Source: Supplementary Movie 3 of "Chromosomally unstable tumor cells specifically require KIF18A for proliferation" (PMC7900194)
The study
The authors use siRNA to deplete kinesin motors that act on spindle microtubules, in chromosomally unstable tumor cell lines and in near-diploid cell lines, and follow growth, mitosis and spindle shape. KIF18A is a kinesin-8 motor known to suppress microtubule growth in the mitotic spindle.

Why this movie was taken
It is one of a set of live recordings of spindles in MDA-MB-231 cells, a chromosomally unstable human triple-negative breast cancer line; a control siRNA cell is shown in another movie. Here the cells received KIF18A siRNA about 24 h before imaging. Microtubules are labelled with siR-tubulin, a live dye, shown in grey; brighter means more labelled microtubules. DNA and centrosomes are not labelled. Single panel, 400 by 400 pixels, 164 frames, one every 2 min (about 5.4 h if none are omitted). No clock or scale bar is visible in the first and last frames.

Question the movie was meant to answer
How are the microtubules of a KIF18A-depleted cell arranged when it enters mitosis, and does the arrangement change over time?

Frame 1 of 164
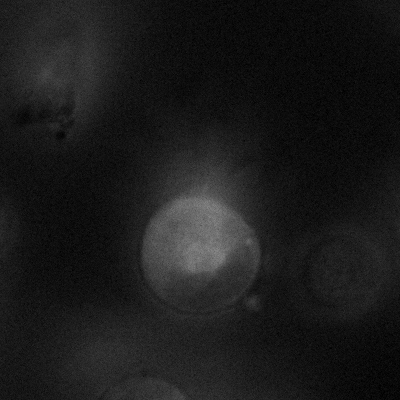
The cell at the centre is a KIF18A-depleted MDA-MB-231 cell that has not yet built a recognisable spindle. It is round, and its siR-tubulin signal is mostly a diffuse haze, with one brighter patch cupping a darker zone on one side. That darker zone is probably the nucleus, which excludes tubulin, and the patch is probably the microtubule array around the centrosomes, though neither DNA nor centrosomes are labelled. No paired poles or fibres are resolved, so late interphase or prophase fits best; a spindle out of focus is less likely but possible. Neighbouring cells are dim and mostly out of focus.

On mitotic entry, the interphase array normally disassembles and two centrosomes nucleate highly dynamic microtubules. Motors and crosslinkers sort these into a bipolar spindle, and kinetochores capture their plus ends. KIF18A walks to those plus ends and damps their growth and shrinkage, which in other cells limits chromosome oscillations and aids alignment. Without it, kinetochore microtubules are less restrained. The experiment asks whether this chromosomally unstable cell can still build and hold two poles. siR-tubulin is taxane-derived and can itself mildly stabilise microtubules, so the control siRNA cell matters for any conclusion.

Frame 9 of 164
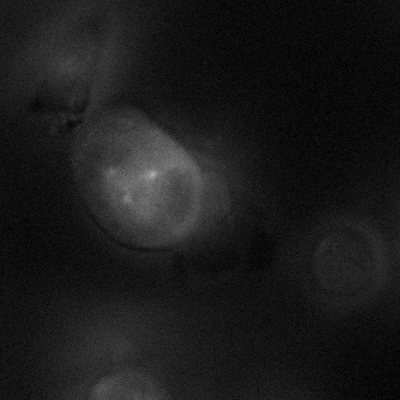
The cell is gathering its microtubules into discrete organising centres, as expected on entry into mitosis. Over about 16 min, the broad siR-tubulin patch sharpened, first into one or two bright foci at its edge. Three separate foci are now visible, one brighter and two weaker, which supports the earlier reading of the patch as a centrosomal array. Each focus is probably an aster, where γ-tubulin nucleates microtubules and dynein with NuMA gathers their minus ends.

No fibres yet join the foci into a spindle. Three foci suggest more than two poles, but some could be acentrosomal clusters. If they are poles, extra centrosomes, which MDA-MB-231 cells can carry, or fragmented pericentriolar material could explain them; nothing here ties them to KIF18A loss. The dark oval beside them still excludes tubulin, so it is probably nucleus or chromosomes, possibly a vacuole.

The cell shifted and elongated abruptly in the last 2 min, probably because it is loosely attached, so part of the apparent spreading of the foci may be rotation.

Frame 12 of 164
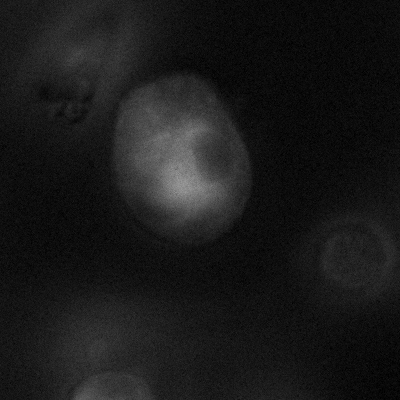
The cell probably carries at least four microtubule-organising foci, one more than I counted before. Two min into this 6 min interval it shows two bright foci, one beside the dark oval and one near the cell edge, plus two weaker ones between them and the opposite edge. The fourth may have been made newly or may simply have rotated into view. No fibres join the foci yet, so they are candidate poles rather than a multipolar spindle.

By the current frame the foci have merged into a broad, brighter patch of siR-tubulin against the oval. The cell also shifted and became rounder, so the asters most likely moved out of the focal plane; real clustering, for example by dynein or the kinesin-14 HSET, cannot be excluded.

The oval still excludes tubulin and keeps a bright focus at its border, where a prophase centrosome would normally sit on the nuclear envelope. It is therefore probably the nucleus, or one lobe of it, with its envelope intact, so the cell is still in prophase. It is small for so large a cell, so a vacuole remains possible.

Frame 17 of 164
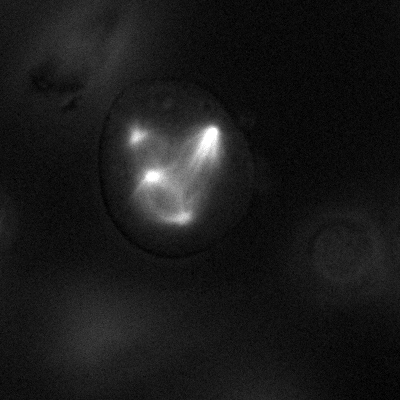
The cell has entered prometaphase and is building a multipolar spindle. Four separate siR-tubulin foci return within 2 min and each persists for the next 8 min, so the earlier merging was a focus effect, not clustering. A bundle from one focus first runs along the edge of the dark oval, as astral microtubules do on an intact nuclear envelope. Over the last 4 min the oval shrinks and is lost, the foci brighten sharply, the cytoplasmic haze fades, and fibres fan from the focus beside the oval across the space it occupied. This most likely marks nuclear envelope breakdown: mitotic kinases and RanGTP promote microtubule assembly around the exposed chromosomes, drawing down soluble tubulin. A vacuole would not be expected to vanish at this moment.

Bundles now link three poles, curving around a darker zone that may hold chromosomes; the fourth is only weakly connected. Because the four foci preceded any spindle, poles torn apart by spindle forces are unlikely. Extra centrosomes fit well, but KIF18A inhibition in another breast cancer line yields extra pericentriolar foci, mostly without centrioles (PMC10824666), so early fragmentation is also possible. Whether the poles cluster or stay apart is still open.

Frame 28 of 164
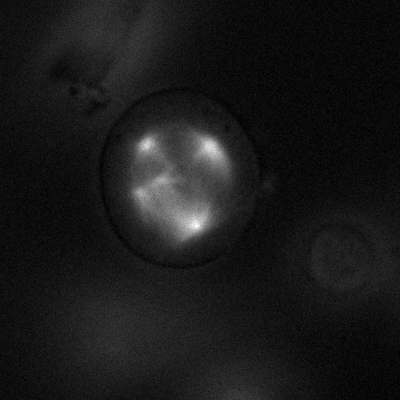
The cell is consolidating a four-pole spindle rather than clustering its poles into two. Over 22 min all four siR-tubulin foci stay separate and become more evenly spaced: the two closest neighbouring pairs move apart, while the wider gaps shrink. Kinesin-5 sliding of antiparallel microtubules probably pushes close poles apart as shared fibres pull in distant ones, though tilt could contribute in a single plane.

The weakly connected fourth pole is now part of the spindle. About 12 to 14 min in, a bundle curves from it around a small dark zone to its nearest neighbour; by the current frame that loop has opened, leaving a bundle pointing inward from the neighbour. Fibres fill more of the interior, while the foci become broader and less intense, probably through microtubule redistribution or defocus. The darker gaps between poles may hold chromosomes, but their alignment cannot be judged.

No anaphase-like separation is visible. The poles' early origin still leaves any role for KIF18A loss unproven.

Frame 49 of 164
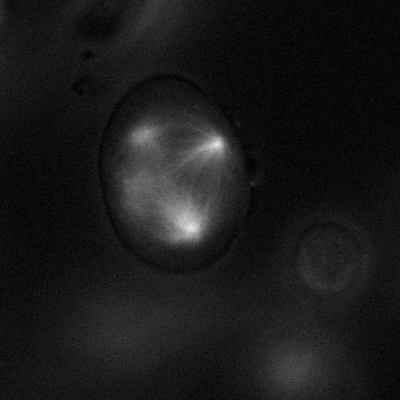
The cell holds its multipolar spindle without clustering the poles or starting anaphase. Over 42 min the three brighter siR-tubulin poles stay separate and move only slightly apart, by about a tenth, while the cell lengthens. Outward sliding by kinesin-5 or cortical dynein pulling could cause this, though tilt may contribute.

The remaining pole, the one that had sent the bundle inward, is no longer clearly resolved. That bundle lines up with a fibre from the pole across the spindle about 28 min in, then fades into a diffuse patch. The pole has probably left the focal plane, but pole defocusing or microtubule loss cannot be excluded. One of the three bright poles now sends distinct fibres inward and toward its neighbours, so its microtubule nucleation and focusing persist.

About 64 min after probable envelope breakdown, the spindle checkpoint is probably still active, as expected if kinetochores remain poorly attached. Extra poles or KIF18A loss could each contribute; without labelled chromosomes, this cell cannot separate them.

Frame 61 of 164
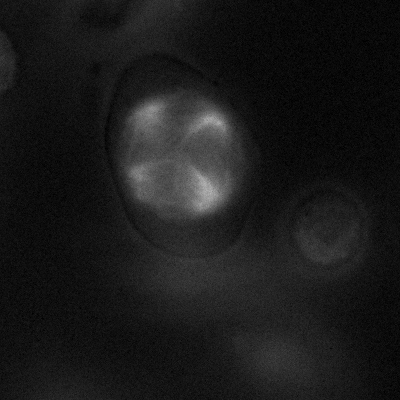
The cell still has a four-pole spindle about 88 min after probable envelope breakdown. The fourth pole reappears from the diffuse siR-tubulin patch as a fibre-bearing focus within about 8 to 16 min, so it had most likely left the focal plane. Regrowth or refocusing at the same site is less likely but possible.

About 16 min in, bundles from all four poles point inward, and those from three appear to meet near the centre. Dark sectors lie between neighbouring poles, where chromosomes may sit in branching plates, as known from other tetrapolar cells. Over the last 4 min the foci dim and broaden and some bundles look curved. Defocus is the simplest reading, but pole loosening or bundles buckling as they lengthen, which KIF18A loss might favour, cannot be excluded.

The poles neither cluster nor keep spreading, which weakens the idea of sustained outward sliding, and no anaphase separation is visible. The checkpoint is probably still unsatisfied.

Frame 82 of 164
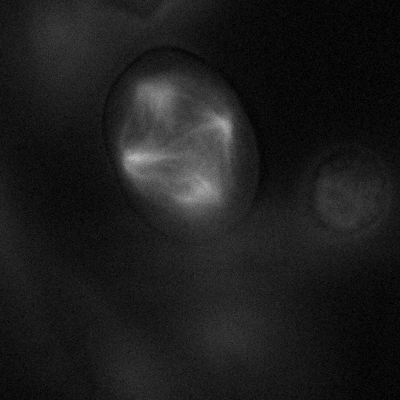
The cell holds its four-pole spindle about 130 min after probable envelope breakdown, with no clustering and no anaphase separation, so checkpoint arrest remains the most likely reading. Individual poles change more than the overall layout. Within 8 min one pole tightens into a bright siR-tubulin focus. It then settles almost against the cell edge and fans bundles inward, and by the current frame one runs straight toward the cell centre. The pole across from it later sharpens into a V, with one arm pointing inward and one along the spindle margin toward its neighbour.

This recovery supports defocus over lasting pole loosening for those two poles. The other two broaden, probably through tilt, though splitting of pole material is possible.

Most pole spacings grow slightly while one shrinks, so there is no uniform expansion. Cortical dynein pulling on astral microtubules could draw the edge pole outward, but cell-shape change could do the same. Chromosome alignment and KIF18A's contribution remain unresolved here.

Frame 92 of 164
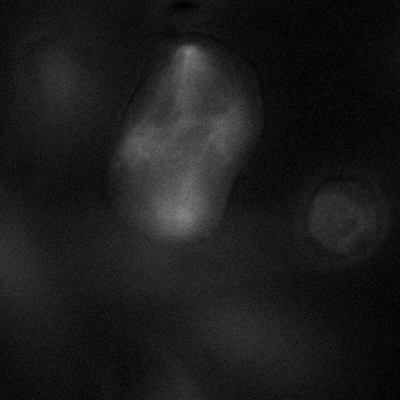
The cell has probably begun a multipolar anaphase, about 140 to 150 min after probable envelope breakdown, although without labelled chromosomes this is inferred from the poles. For the first 10 min its four siR-tubulin poles barely change spacing. Over the next 10 min the two at the ends of the cell's long axis move roughly half again as far apart, and one ends up sharply focused against the cortex. The two lateral poles broaden without separating, and their thick inward bundles fade, leaving longer, fainter fibres through the interior.

The poles separate more than the cell lengthens, so shape change alone does not explain it. As Cdk1 activity falls, antiparallel sliding and cortical dynein pulling normally lengthen the spindle, and the fading bundles could be kinetochore fibres shortening. Tilting of a tetrapolar spindle that is still arrested could mimic part of this. The cell's flanks are flattening and slightly indented, but no clear furrow has formed. A furrow or midzone would settle it.

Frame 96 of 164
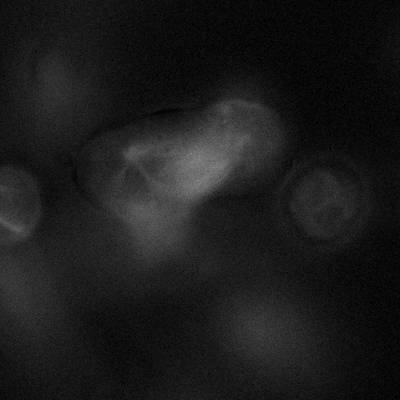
The cell has probably moved from anaphase into multipolar cleavage, about 158 min after probable envelope breakdown. One flank, only slightly indented before, folds inward over 8 min. A shallower indentation appears on the opposite side, leaving three broad lobes, though no daughter has separated. From about 4 min, siR-tubulin bundles condense beside the deeper fold, running between the two lobes it divides, as expected for a midzone between separating poles. In other cells PRC1 crosslinks such antiparallel microtubules, and centralspindlin there activates RhoA to drive actomyosin contraction.

This strengthens the anaphase reading over a tilting, arrested spindle, but rotation and cortical contraction without cytokinesis could still mimic it. The cell also turns, so the loss of the sharp cortical pole is probably defocus. One lateral pole refocuses, sending two fibres around a dark zone that may hold chromosomes. So pole clustering did not precede the apparent cleavage, and unequal segregation is likely, but KIF18A's contribution remains unproven.

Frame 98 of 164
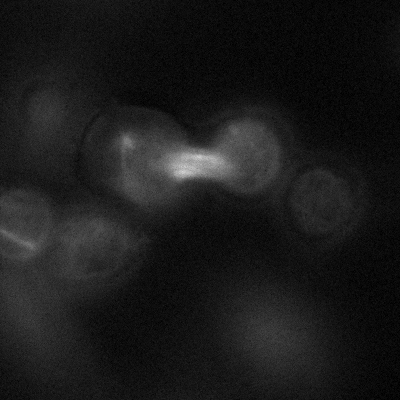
The cell is cleaving, about 162 min after probable envelope breakdown, which makes tilt of an arrested spindle very unlikely. Within 4 min the neck narrows from both sides to roughly half its width, and the diffuse siR-tubulin patch condenses into bright parallel bundles spanning it. The ingressing furrow is probably compacting an anaphase midzone, although sharper focus may add to the gain.

The third lobe blurs and spreads to one side over the first 2 min and is gone by the current frame. A body not resolved there before now lies close by, tapering back toward the lobe's former place and carrying a similar amount of signal. It is probably a third daughter that has pinched off; tetrapolar HEK293 cells can likewise yield three daughter nuclei (PMC2289843). No bridge to it is seen, and an out-of-focus neighbour had lain beneath the cell, so a neighbour rising into focus remains possible.

The larger body keeps a sharp pole with one fibre, and the smaller briefly shows two faint foci. The poles are probably being shared among the daughters, so unequal chromosome inheritance remains likely.

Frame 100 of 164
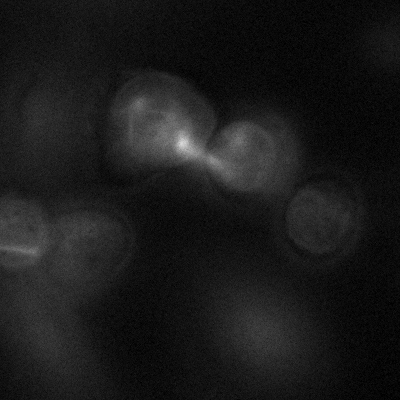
The cell has nearly finished furrowing and is compressing its midzone into an intercellular bridge, about 166 min after probable envelope breakdown. Within 2 min the parallel siR-tubulin bundles bunch into two bright segments with a dimmer waist. By the current frame the waist is about a third of its former width and the rounded bodies almost touch beside it. Actomyosin constriction is probably packing the overlapping microtubules together. The dimmer waist may be an early midbody, whose dense overlap often labels weakly in other cells, but a thin or tilted bridge could look the same. Abscission is not visible.

The larger body keeps a pole, now with two fibres diverging around a darker zone that may hold chromosomes; the smaller has one broad focus. The separate body beside them begins to round off its tapered end, as expected if it is a daughter relaxing after pinching off. It shows no focused pole and no bridge to either body, so its origin is still not proven. Three-way cleavage with one visible bridge is the likelier reading, and how the four poles were shared remains unclear.

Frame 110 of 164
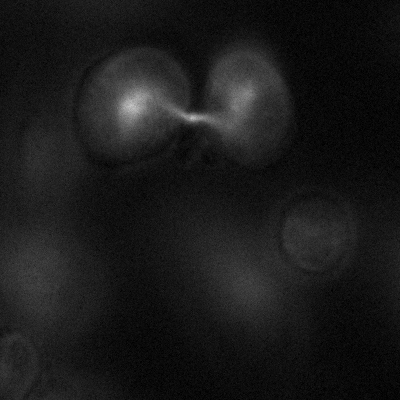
The cell has completed furrowing and is in late cytokinesis, with two daughters joined by one intercellular bridge about 186 min after probable envelope breakdown. The midzone draws out into a longer, thinner siR-tubulin bundle. For a few minutes around 10 min in, it shows two bright segments on either side of a bend; these give way to one bright central spot, seen for the last 4 min. A midbody is therefore plausible but not resolved, and the bridge is unbroken, so abscission is not visible.

Each daughter builds a broad, bright microtubule array away from the bridge, most clearly after 14 min. Falling Cdk1 activity probably lets centrosomes and other sites rebuild interphase arrays. A small peripheral focus in the larger daughter fades, so extra poles may have gathered into its main array or left focus.

The two daughters now differ little in width, so their earlier unequal look was probably partly tilt. The probable third daughter sinks out of focus with no visible tether. The dim round cell touching the smaller daughter has been present since the start and is an unrelated neighbour. Three-way cleavage remains favoured, but chromosome shares are unknown.

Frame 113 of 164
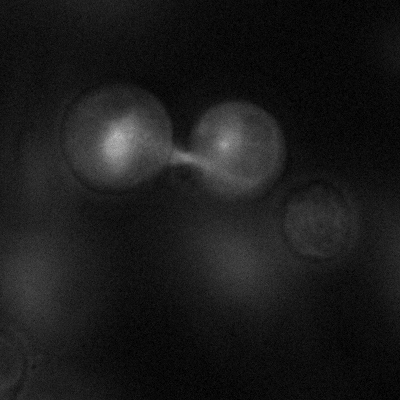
The two daughters remain connected by an unbroken bridge in late cytokinesis, about 192 min after probable envelope breakdown, while each keeps its own microtubule array. The bridge's siR-tubulin spot stays compact for the first 2 min, stretches along the bridge, then dims and broadens. Bridge microtubules may be loosening or disassembling, which precedes ESCRT-III-driven abscission in other cells, but defocus is likelier because the daughters are still moving. Bridge fibres splay into the smaller daughter and follow its margin, so its connection persists.

The smaller daughter shows a small focus within its array, seen after 2 min and again now, probably a centrosome nucleating an interphase aster. The larger daughter's array stays broad, so several clustered centrosomes could hide inside it. The smaller daughter is up to about a tenth narrower in this plane, but the difference changes from frame to frame, so it probably reflects where the focal plane cuts each cell. It does not reveal how chromosomes were shared.

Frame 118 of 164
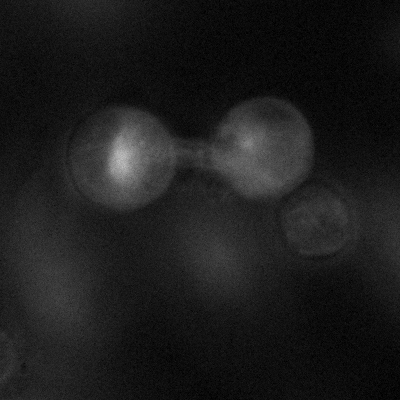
The two daughters are moving apart in late cytokinesis, about 202 min after probable envelope breakdown, and the bridge between them is lengthening. The gap between the daughters roughly doubles. After 2 min the siR-tubulin spot has become a straight strand; a narrow bundle persists until 6 min, then gives way to a broader, dim, granular connection. Unbundling of midzone microtubules precedes abscission in other cells, but the bridge swings with the moving daughters, so a bundle tilting out of the focal plane could look the same even while the cell outlines stay sharp. The connection is still continuous, and nothing suggests that it is reopening to make one binucleate cell.

The larger daughter's array becomes a band with a sharp edge facing away from the bridge, perhaps bordering a reforming nucleus. The smaller daughter keeps one aster-like focus. The two are now within a few percent in width. Treated as spheres, together they hold only about half of the mother's estimated volume, against roughly four-fifths for the two daughters of the control siRNA cell. That fits a third daughter having taken the rest, though single-plane outlines make this estimate rough.

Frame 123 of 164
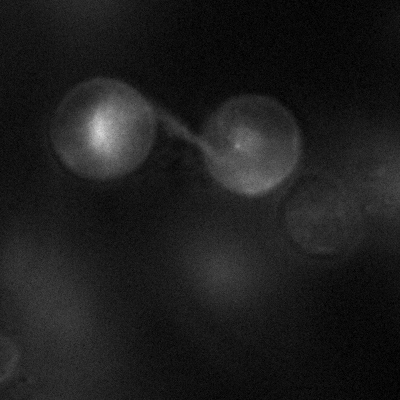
The two daughters are still in late cytokinesis, about 212 min after probable envelope breakdown, and their bridge is longer and narrower but unbroken. Within 4 min a thin siR-tubulin strand is again resolved inside the broad connection, which then narrows around it. A microtubule bundle therefore persists in the bridge, tilt or focus probably blurred it before, and early reopening is unlikely.

The daughters' centres move only slightly apart, while the bridge swings to meet both cells obliquely. The extra length therefore comes largely from the daughters rolling or shifting around their tether, probably because they are weakly attached. No gap marks abscission, and no midbody is clearly resolved.

The smaller daughter's focus sharpens to a point with a hazier patch beside it, supporting a centrosome nucleating an interphase aster. The larger daughter's band becomes shorter and blunter, perhaps by rotation, so it still does not reveal how many poles that daughter inherited.

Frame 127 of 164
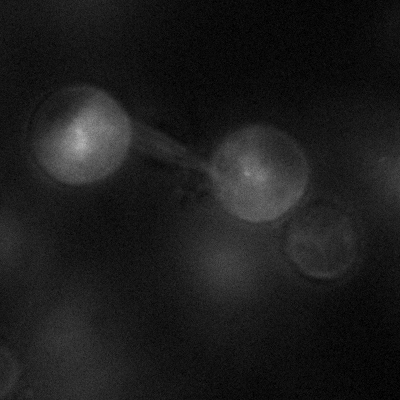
The two daughters are pulling or drifting apart in late cytokinesis, about 220 min after probable envelope breakdown, and the bridge lengthens while still joining them. Unlike in the last interval, their centres separate clearly, by about a fifth, with the largest step in the final 2 min, so rolling alone cannot explain it. Traction is possible, but both cells remain round, so passive drift or membrane tension is equally plausible.

The bridge's distinct siR-tubulin strand becomes dim and granular over 4 to 6 min. Faint fibres then run lengthwise through a bridge that is broad at the larger daughter and tapers toward the smaller one. Microtubules probably persist in a looser or tilted bundle; neither abscission nor a midbody is resolved.

The larger daughter's band spreads into a broader array around a small bright focus, beside a dark sector that may be its nucleus. The smaller daughter's focus may now be two close spots, perhaps two centrosomes, but their separation is marginal. Neither array reveals how the four poles were shared.

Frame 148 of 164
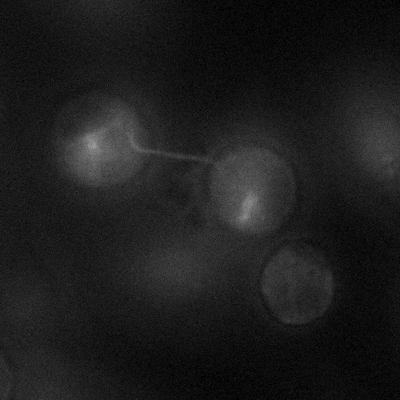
The two daughters remain tethered in late cytokinesis, about 262 min after probable envelope breakdown, as their bridge compacts into a thin, unbroken siR-tubulin strand. The broad connection narrows within 8 to 14 min and stays thin, which supports a persistent bundle over microtubule loss or early reopening, though better focus may contribute. A thicker segment appears near its middle at 14 to 20 min but does not persist, so no midbody is secure.

The daughters later come about a tenth closer, so the earlier separation was not sustained. The strand stays straight between them but bends where it meets the larger daughter and follows its margin, suggesting that this cell rolled around an attached tether.

The smaller daughter's focus moves away from the bridge and becomes a short, bright bar, perhaps a bundled array or two nearby centrosomes. The larger daughter's fibres converge on one focus bordering a dark sector, probably its nucleus, consistent with an interphase aster; centrosome number remains unresolved.

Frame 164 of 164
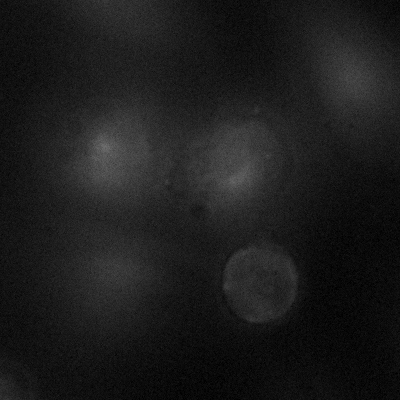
The two daughters each keep a microtubule array about 294 min after probable envelope breakdown, but whether they have separated can no longer be told. Their siR-tubulin bridge is distinct for 6 min, faint by 10 to 16 min, and unresolved from about 22 min. Abscission could explain this, but both daughters blur together while the round neighbour stays sharp, so they probably moved out of the focal plane and took the bridge with them. No cut end or recoil appears; instead they come roughly a sixth closer, perhaps through drift, tilt or tether tension.

The larger daughter keeps one focus, and the smaller daughter's bar softens into a short oblique band, probably defocus rather than microtubule loss.

Overall, this cell had four foci before a spindle formed, held them as separate poles for over two hours, and then divided into two tethered daughters and probably a third. That order argues against poles splitting from a bipolar spindle. Pre-existing extra centrosomes and pericentriolar material fragmented before spindle assembly both remain possible; this movie alone cannot attribute either to KIF18A loss.

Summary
This KIF18A-depleted cell began rounded, with a perinuclear siR-tubulin patch. By 16 min the patch had resolved into three foci, and by about 18 min into four, probably asters nucleated and focused by γ-tubulin, dynein and NuMA. Around 32 min, probable nuclear envelope breakdown, fibres crossed the former nuclear space. A four-pole spindle formed, presumably around chromosomes exposed to the poles' microtubules. Its poles shifted and sometimes left focus, but neither clustered nor collapsed until about 172 min, consistent with an active spindle checkpoint.

From 172 to 182 min two poles moved sharply apart, probably anaphase. At 190 min the cell showed three lobes. By 194 min a midzone spanned the neck between two of them, and the third had probably pinched off as a separate daughter. Furrowing compressed the midzone into a bridge by 198 min. Two similar-sized daughters rebuilt microtubule arrays and stayed tethered until at least 300 min. By 316 min the bridge was unresolved, probably through defocus; abscission was never shown. Chromosome shares are unknown.

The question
The movie answers partly. It shows the arrangement well: the cell entered mitosis with several microtubule foci (frames 9 to 17), organised them into a four-pole spindle (frame 28) and kept them separate (frames 49, 61 and 82). The arrangement did change, through spacing, fibre pattern and finally probable anaphase (frame 92), but I saw no bipolar stage that later became multipolar. The loss of one pole at frame 49 was probably focus, since it returned by frame 61. The control siRNA cell stays bipolar, while another KIF18A-depleted cell of the study (Supplementary Movie 2) is bipolar for over 4 h before extra poles appear, so this cell reached multipolarity by a different order of events.

The cause is not answered. If the magnification is the same, this cell is about one and a half times as wide as the control cell, which fits an earlier failed division that doubled its centrosomes. However, KIF18A inhibition in MDA-MB-157 cells produces extra pericentriolar foci, mostly without centrioles (PMC10824666), and fragmentation before envelope breakdown would look alike here. One cell without centrosome labels cannot tie either to KIF18A loss.

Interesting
First, four poles probably yielded three daughters. The third lobe's signal moved off to one side and a tapered body with a similar amount of signal appeared there; the two tethered daughters hold only about half of the mother's estimated volume, against about four-fifths in the control. Tetrapolar HEK293 cells can likewise give three daughter nuclei (PMC2289843). I am moderately sure, since no bridge to the third body was seen and a neighbour could have risen into focus. Volumetric imaging with labelled membrane and centrin would test this.

Second, the cell probably entered anaphase about 140 to 150 min after envelope breakdown without clustering its poles; the control cell took about 90 min. It may have satisfied the checkpoint on a multipolar spindle, or escaped it, as proposed for other multipolar cancer cells (PMC2289843). The cleavage is secure; the checkpoint state is a guess. Labelled Mad1 or Mad2, cyclin B1 and DNA, with or without an Mps1 inhibitor, would distinguish these.

Third, the bridge persisted for at least 100 min. Trapped chromatin could delay abscission through Aurora B, but this duration may be normal, and siR-tubulin may stabilise the bridge. Persistence is well supported; delay is not. Compare control cells and low-dye cells, imaging CHMP4B, LAP2β and DNA.

